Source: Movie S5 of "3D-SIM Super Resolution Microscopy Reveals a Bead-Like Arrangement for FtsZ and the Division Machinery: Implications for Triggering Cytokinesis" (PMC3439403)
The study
The authors use 3D structured illumination microscopy (3D-SIM), a super resolution method, to image the Z ring, formed by the tubulin-like protein FtsZ at the division site, in Bacillus subtilis and Staphylococcus aureus.

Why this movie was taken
It follows one Z ring, which the authors class as constricting, in a live B. subtilis cell of strain SU570, where FtsZ-GFP replaces native FtsZ as the only FtsZ. SU570 was grown and imaged at 30°C. Right: greyscale 3D-SIM (OMX Blaze) fluorescence of the ring; brighter means more FtsZ-GFP. Left: 3D plot of fluorescence intensity; height is intensity (axis 0-100, units not given) and colours mark bands of 10, not different molecules. One image every 5 s; printed clock 0 to 55 s. No scale bar. Stated resolution is about 118 nm laterally and 280 nm axially, so detail can differ between parts of a ring; the exact viewing orientation is not stated for this movie.

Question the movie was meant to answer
How is FtsZ-GFP distributed around a ring at this stage, and what, if anything, happens to that distribution and to the ring over about a minute?

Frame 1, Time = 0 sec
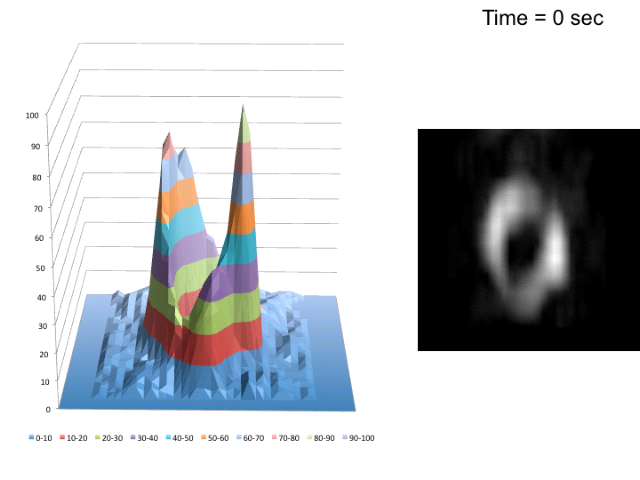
In a dividing *B. subtilis* cell, FtsZ binds GTP and assembles into short protofilaments that FtsA and SepF tether to the inner face of the membrane at midcell. There the Z ring recruits the enzymes that build the septal wall inward. Earlier photobleaching work showed that FtsZ subunits exchange within seconds as GTP is hydrolysed, so a ring can persist while its material is constantly replaced. Because FtsZ-GFP is the only FtsZ in this cell, dim stretches cannot be hiding an unlabelled pool. Sampling every 5 s tests whether the distribution of FtsZ is fixed or remodels while the ring is in its constricting stage.

At 0 s the ring surrounds a dark centre, but FtsZ is unevenly loaded around it. One side carries a compact, dense cluster peaking above 90, and the opposite side a longer arc with twin summits, the higher in the 70-80 band. Between them the signal falls to roughly 20-30 at the lower end of the ring, and a narrow dim gap separates the upper end from the dense cluster. FtsZ there is probably sparse rather than absent, since thin filaments could go unresolved. Direction-dependent resolution may exaggerate the contrast between sides and ends, and one frame cannot show constriction itself.

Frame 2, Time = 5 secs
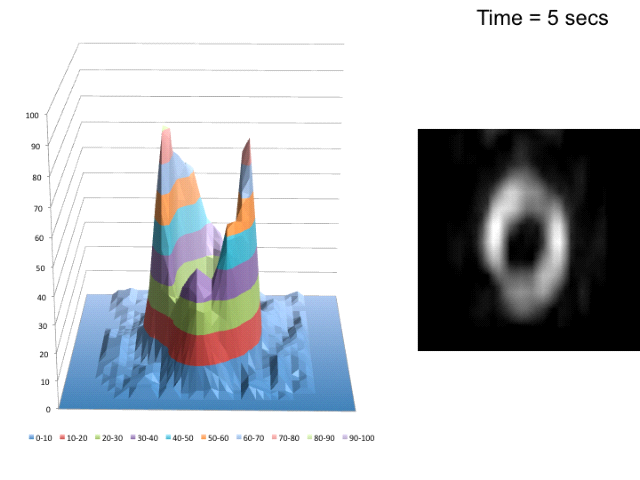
FtsZ is redistributing around the ring within 5 s. The dense cluster has lost material, its peak falling from above 90 into the 70-80 band, while a broad shoulder at 50-60 now flanks it. The lower end has gained FtsZ, with a small new peak of 30-40 where the signal was 20-30, and the narrow gap at the upper end has filled in. On the opposite arc, one summit has edged just above 80 and the second has softened into a shoulder.

Bleaching could dim the cluster but not raise other stretches. Probably filaments are shrinking in the cluster as GTP is hydrolysed, while subunits from the cytoplasm add elsewhere. Filaments shifting along the membrane into neighbouring stretches would look similar, and total signal cannot distinguish them. Reconstruction noise may account for the smaller changes. The ring's outline is essentially unchanged, so FtsZ remodels here without measurable constriction.

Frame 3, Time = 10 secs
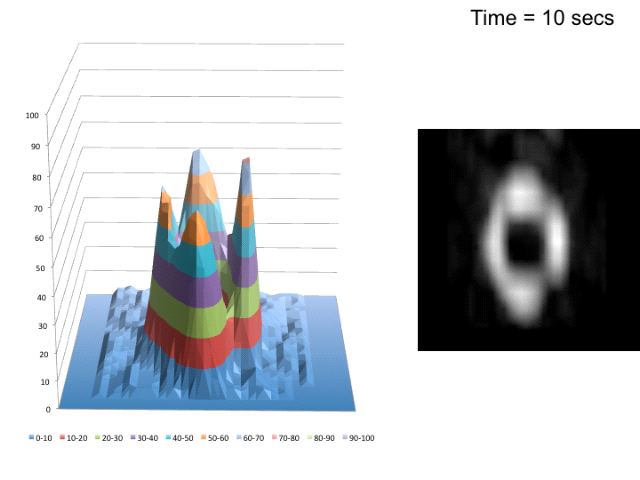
FtsZ is moving out of the long arc and concentrating at the ring's two ends, so four separate clusters now stand where two sides dominated. The arc's summit has fallen from just above 80 to about 60. The lower end has climbed to 50-60, a second consecutive rise that makes noise a weaker explanation, and the upper end now has its own peak in the 60-70 band. The original dense cluster has slipped only slightly, to just above 70, while a gap near 20 has opened between it and the lower end.

Later work in *B. subtilis* showed FtsZ filaments treadmilling at roughly 30 nm/s, about 150 nm per frame here. Growth at one filament end and loss at the other could therefore shift material from the arc and the new gap into the ends, though exchange with the cytoplasm fits too. A small focus change might favour ends over sides, but would not readily explain the one-sided gap. The ring has not measurably narrowed.

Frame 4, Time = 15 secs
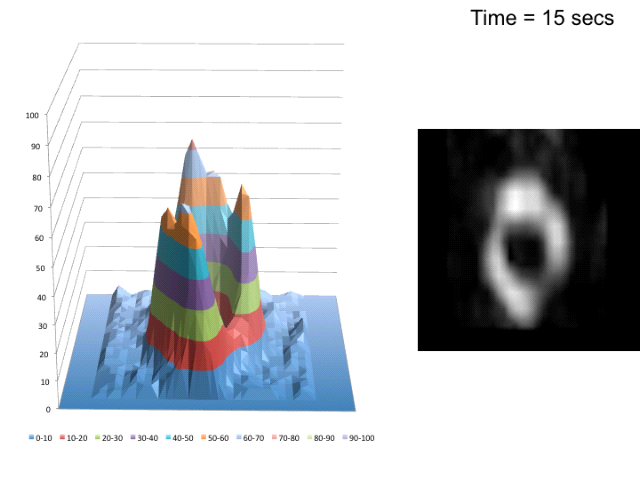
FtsZ continues to leave the original dense cluster and accumulate at the upper end, which is now the most heavily loaded part of the ring. The cluster has fallen from just above 70 to 50-60, its third consecutive loss, while the upper end has climbed from 60-70 to just above 70 and broadened, with a better-filled bridge to the cluster. On the opposite side, the long arc and lower end have merged into one ridge with summits of roughly 55-65. The gap between the lower end and the cluster has deepened to 10-20; its persistence argues against noise.

Bleaching may contribute to the cluster's decline but not to the upper end's rise. The filled bridge would suit filaments treadmilling from cluster to upper end, though local disassembly with cytoplasmic subunits adding elsewhere remains possible. The dark centre shows no clear narrowing, so FtsZ remodels much faster than the ring constricts, and the ring persists despite a sparsely occupied stretch.

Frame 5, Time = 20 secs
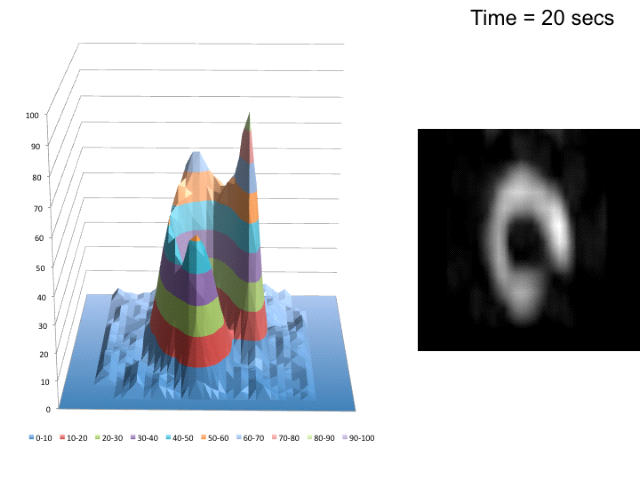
FtsZ has reloaded the side that was emptying: the original dense cluster, after three consecutive losses, jumps from 50-60 to 80-90 within 5 s and is again the densest part of the ring. The upper end drops from just above 70 to 60-70, and the bridge between them fills to 50-60. The lower end falls to just above 50, and a dip to about 40 now divides it from the long arc.

The rebound shows that bleaching alone did not set the cluster's decline, and it weakens my earlier idea of one-way treadmilling from cluster to upper end. Filaments treadmilling in both directions, as later work reported, or a burst of assembly from cytoplasmic subunits could each explain it.

The gap beside the lower end has sunk to about 10, near background, leaving the ring almost C-shaped. Sparse filaments may still span it, and the ring shows no clear narrowing or collapse.

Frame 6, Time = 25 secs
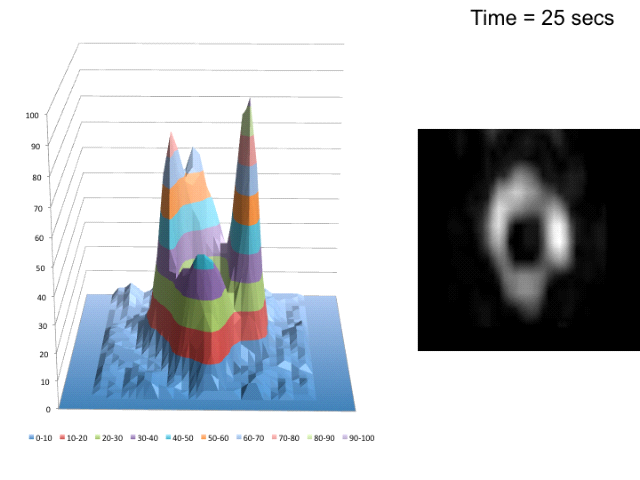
FtsZ has re-bridged the ring's most depleted stretch, so the near-C-shaped ring is closed again. The gap between the lower end and the dense cluster rises from about 10 to 20-30, while the lower end falls from just above 50 to 40-50. The cluster gains for a second interval, to just above 90, and the long arc grows a sharp summit in the 70-80 band. The bridge from cluster to upper end thins from 50-60 to 30-40, although the upper end's peak stays at 60-70.

Neighbouring stretches are thus gaining and losing FtsZ together. Probably subunits are joining filaments at some sites and leaving at others, or filaments are sliding from the bridge and lower end into their neighbours. A small focus shift could favour the sides, but would not readily refill one gap.

FtsZ is again densest on the two sides, as at 0 s, but the path there was not steady one-way flow. The ring shows no clear narrowing.

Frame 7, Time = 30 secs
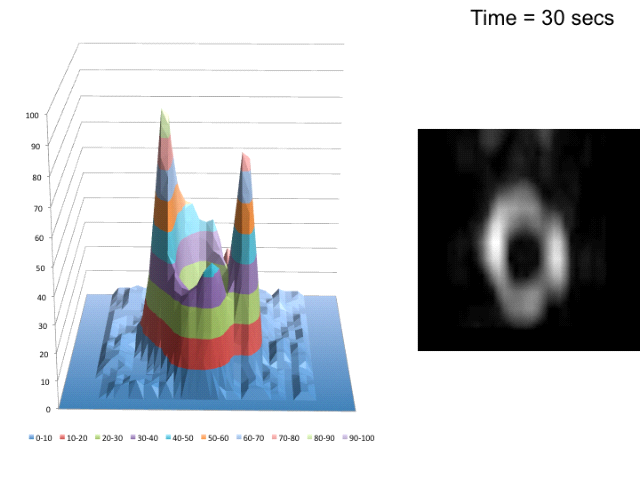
FtsZ density has switched sides: the long arc, rather than the original dense cluster, is now the most heavily loaded part of the ring. The arc's summit climbs from the 70-80 band to 80-90, while the cluster drops from just above 90 to 70-80. The upper end also loses its separate 60-70 peak, becoming a slope of about 40-50 descending from the arc, and its bridge to the cluster thins further. The lower end holds near 40 and its link to the cluster persists.

Opposite changes on the two sides rule out bleaching or overall dimming as the sole cause. The upper end could have fed the adjoining arc as filaments treadmilled. At about 150 nm per interval, however, filaments probably could not travel from the cluster halfway around the ring, so its loss more likely reflects release into the cytoplasm or local spreading. The dark centre still shows no clear narrowing.

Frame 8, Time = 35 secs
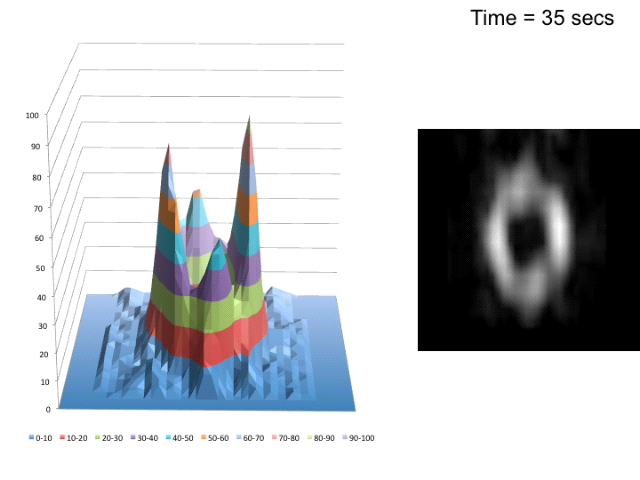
FtsZ density switches sides again: the original dense cluster rises from about 76 to about 86, while the long arc falls from just under 90 to about 76. Both sides have now reversed direction within 5 s, each by 10 units or slightly more, which suggests local fluctuation rather than steady transfer around the ring.

The ends also change. The upper end, recently just a slope off the arc, regains its own peak just above 50, and its thin bridge to the cluster refills to about 30-40. The lower end narrows into a peak of 40-50, and the arc's dense stretch now extends further toward it. Probably filaments are shortening in some places while subunits, or filaments treadmilling from nearby, build up others. Cytoplasmic exchange would account for the cluster's quick recovery, though focus drift may contribute to the changing ends, which also look more diffuse.

The dark centre has become more angular but not smaller, so there is still no measurable constriction.

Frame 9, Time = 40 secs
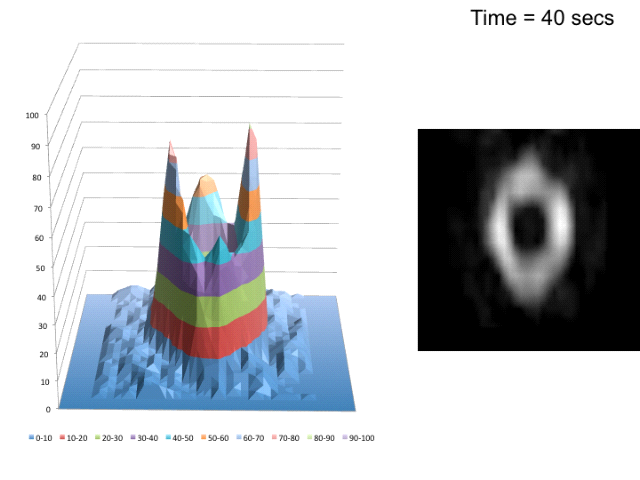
FtsZ fills the ring's sparse stretches, leaving it more continuous than at any earlier time point. The gaps on both sides of the lower end rise together, from about 30 to nearly 40, so its isolated peak becomes a small crest on a continuous band. The upper end broadens and climbs within the 50-60 band, and its bridge to the dense cluster also strengthens. The cluster slips from about 86 to just above 80, while the long arc holds at 70-80.

Summed around the ring, FtsZ-GFP does not rise in this interval, so the infilling needs no net uptake from the cytoplasm. Filaments treadmilling or spreading in from denser neighbours could close such short gaps. Subunits leaving some sites and joining others through the cytoplasm, without net gain, would look the same. A slight focus change could smooth the ends, so the evenness may be partly optical.

The dark centre is rounder and shorter where the lower end filled in, but the ring's outer outline has not clearly shrunk. That fits infilling better than constriction.

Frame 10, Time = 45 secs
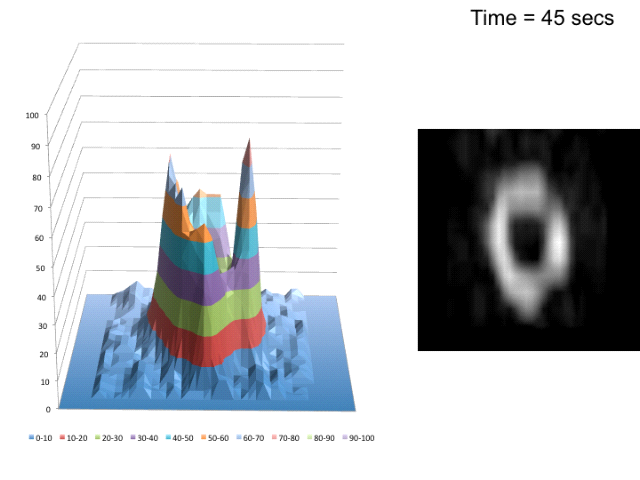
FtsZ loads the lower end of the ring while the summits of both dense sides fall, so the even, continuous state at 40 s lasted only one frame. The lower end climbs from 40-50 into the 50-60 band and joins the long arc in a nearly unbroken ridge. The gap on its other side, toward the original cluster, sinks back to roughly 30. The arc's summit drops from about 77 to just above 70 and breaks into smaller peaks, while the cluster slips only slightly, from just above 80 to just below it. The upper end flattens into a broad plateau near 50.

The arc's loss beside the lower end's gain suits filaments treadmilling or spreading over that short distance, though subunits cycling through the cytoplasm would look the same. Bleaching could contribute to both sides dimming, but not to the lower end's rise. The notches now flanking the cluster suggest sparser filaments there, not a clear break. The dark centre has shifted in shape without clearly narrowing.

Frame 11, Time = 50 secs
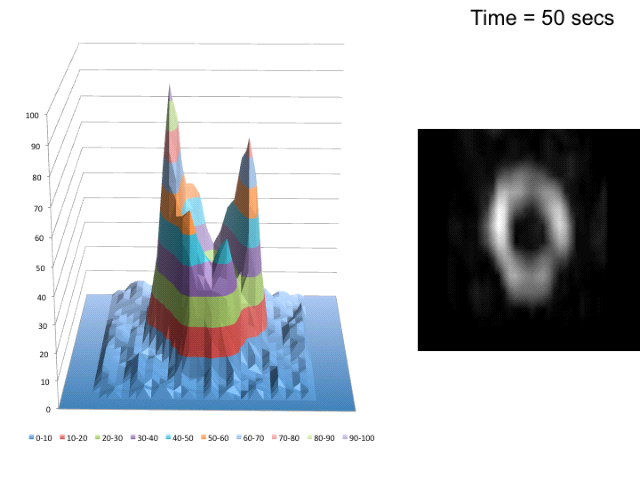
FtsZ has concentrated sharply on the long arc, whose summit jumps from just above 70 to about 95, its highest value in the movie. The original dense cluster stays in the 70-80 band, so the arc did not draw on the cluster's peak. The losses lie elsewhere: the upper end, the lower end and the cluster's lower flank all thin, and FtsZ-GFP summed around the ring stays level. The arc's gain therefore looks like redistribution within the ring, or release and rejoining in balance, rather than a net burst of assembly.

The lower end's 50-60 crest splits into a shoulder on the arc and a separate 40-50 peak, and the gap to the cluster deepens to 20-30. The upper plateau slopes down from the arc, while the cluster gains a shoulder toward it. Filaments treadmilling or sliding from both ends could have fed the arc, with cytoplasmic exchange also possible. Such late loading shows that bleaching does not set the pattern. The lower end looks blunter, but the dark centre has not clearly narrowed, so this is not good evidence of constriction.

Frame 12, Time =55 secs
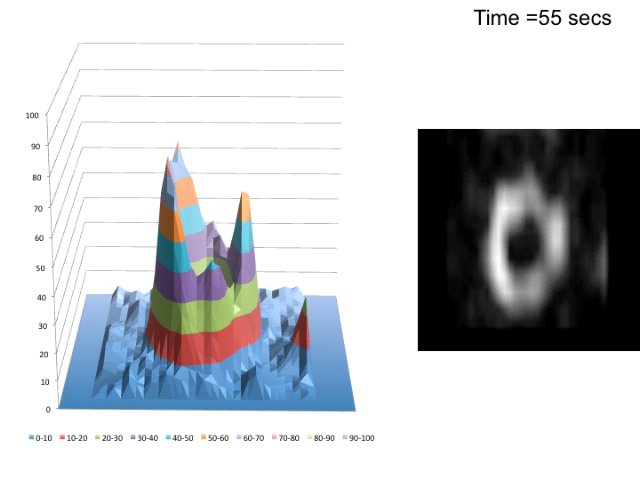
FtsZ has spread out along the long arc in the final interval, while the original cluster loses material. The arc's sharp summit falls from about 95 to twin summits in the 70-80 band, one toward each end of the ring, and the stretch nearer the lower end grows denser as the peak collapses. The cluster drops from the 70-80 band to about 60, and both ends keep only small crests near 40. Probably filaments on the arc are shortening or sliding apart locally while others release subunits to the cytoplasm. Summed around the ring, FtsZ-GFP falls by only about 7%, so bleaching or a focus change could account for that small loss but not for the arc's reshaping.

A new patch of 20-30 appears well off the ring. It may be stray FtsZ, but its place at the image edge, amid stronger background, makes an artefact likely.

Over 55 s, FtsZ stayed unevenly distributed, with dense and sparse stretches changing every few seconds, yet the ring persisted. Its lateral width drifted down by no more than about 3-4%, close to the frame-to-frame scatter, so the remodelling far outpaced any constriction. These images cannot separate treadmilling from cytoplasmic exchange, or show that remodelling drives constriction.

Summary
In *B. subtilis*, FtsZ polymerises with GTP into membrane-tethered filaments that form the Z ring and organise septal wall synthesis. Hydrolysis lets subunits leave and rejoin, so the ring can persist while its parts change. In this cell FtsZ was uneven from the start: at 0 s a dense cluster above 90 faced a long arc in the 70-80 band, with sparser ends. By 15 s the cluster had fallen to about 60, the upper end had become densest, and a gap of 10-20 had opened beside the lower end. That gap sank to about 10 at 20 s while the cluster rebounded to about 86, then refilled to 20-30 by 25 s. The arc became densest at 30 s, and FtsZ filled the ring most continuously at 40 s. The arc peaked at about 95 at 50 s, then spread along its length by 55 s while the cluster fell to about 60. Local density often changed by 10-25 units in 5 s, but FtsZ-GFP summed around the ring stayed within roughly 7% of its mean, so most of the change was redistribution. The ring persisted without clear narrowing. Treadmilling and cytoplasmic exchange probably both contributed.

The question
The movie answers this partly. It clearly shows FtsZ-GFP distributed heterogeneously in every frame, with a pattern that changes within 5 s. The clearest evidence is the cluster's decline and rebound (0, 15, 20 s), the gap's opening and refilling (15-25 s), the switch in the densest side (25-30 s), and the fuller ring at 40 s. Bleaching cannot explain the rises, and the summed ring signal shows no steady decline. The ring also shifts back and forth along its long axis, which is probably the optical axis, by up to about a sixth of its height, so focus shifts, reconstruction noise and unequal resolution may alter individual values. The lateral width falls by no more than about 3-4%, close to the measurement scatter. The same authors' 10-minute movie of another constricting ring narrows at a similar rate, so 55 s is too short to show constriction or exclude it. The movie does not establish how FtsZ moves, or whether remodelling drives constriction. It follows only one ring.

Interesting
1. FtsZ repeatedly rebuilt dense peaks on the same two sides (0, 25, 30, 40 s). These may be favoured assembly or anchoring sites. Confidence is low, because direction-dependent resolution could favour the sides: the companion ring followed for 10 minutes is also brightest there, although a non-constricting companion ring is often brightest at one end. Imaging vertically trapped cells with labelled FtsA, SepF or PBP2B, and fixed-cell controls, would test this.

2. The ring survived a nearly empty stretch at 15-20 s and re-bridged it by 25 s. The Z ring may therefore not need to be a uniformly continuous hoop. Confidence is moderate that FtsZ was sparse there, but low that it was absent: later cryo-electron tomography of dividing *B. subtilis* found the Z ring mostly continuous, though only in sections covering part of the cell (PMC8192124). Live imaging followed by tomography of the same ring could look for filaments in such gaps.

3. Not every local gain had a matching loss. Between 15 and 20 s the cluster gained about 25 units and the summed ring signal rose about 10%, which could reflect a burst of assembly from cytoplasmic FtsZ. Between 45 and 50 s the arc gained about as much, but losses at both ends and on the cluster's lower flank balanced it, which suits local redistribution. Confidence is moderate that the changes are real, but low on mechanism. Faster imaging with single-molecule tracking and calibrated total intensity, compared with GTPase-defective FtsZ or PC190723-treated cells, would help separate assembly from filament movement.

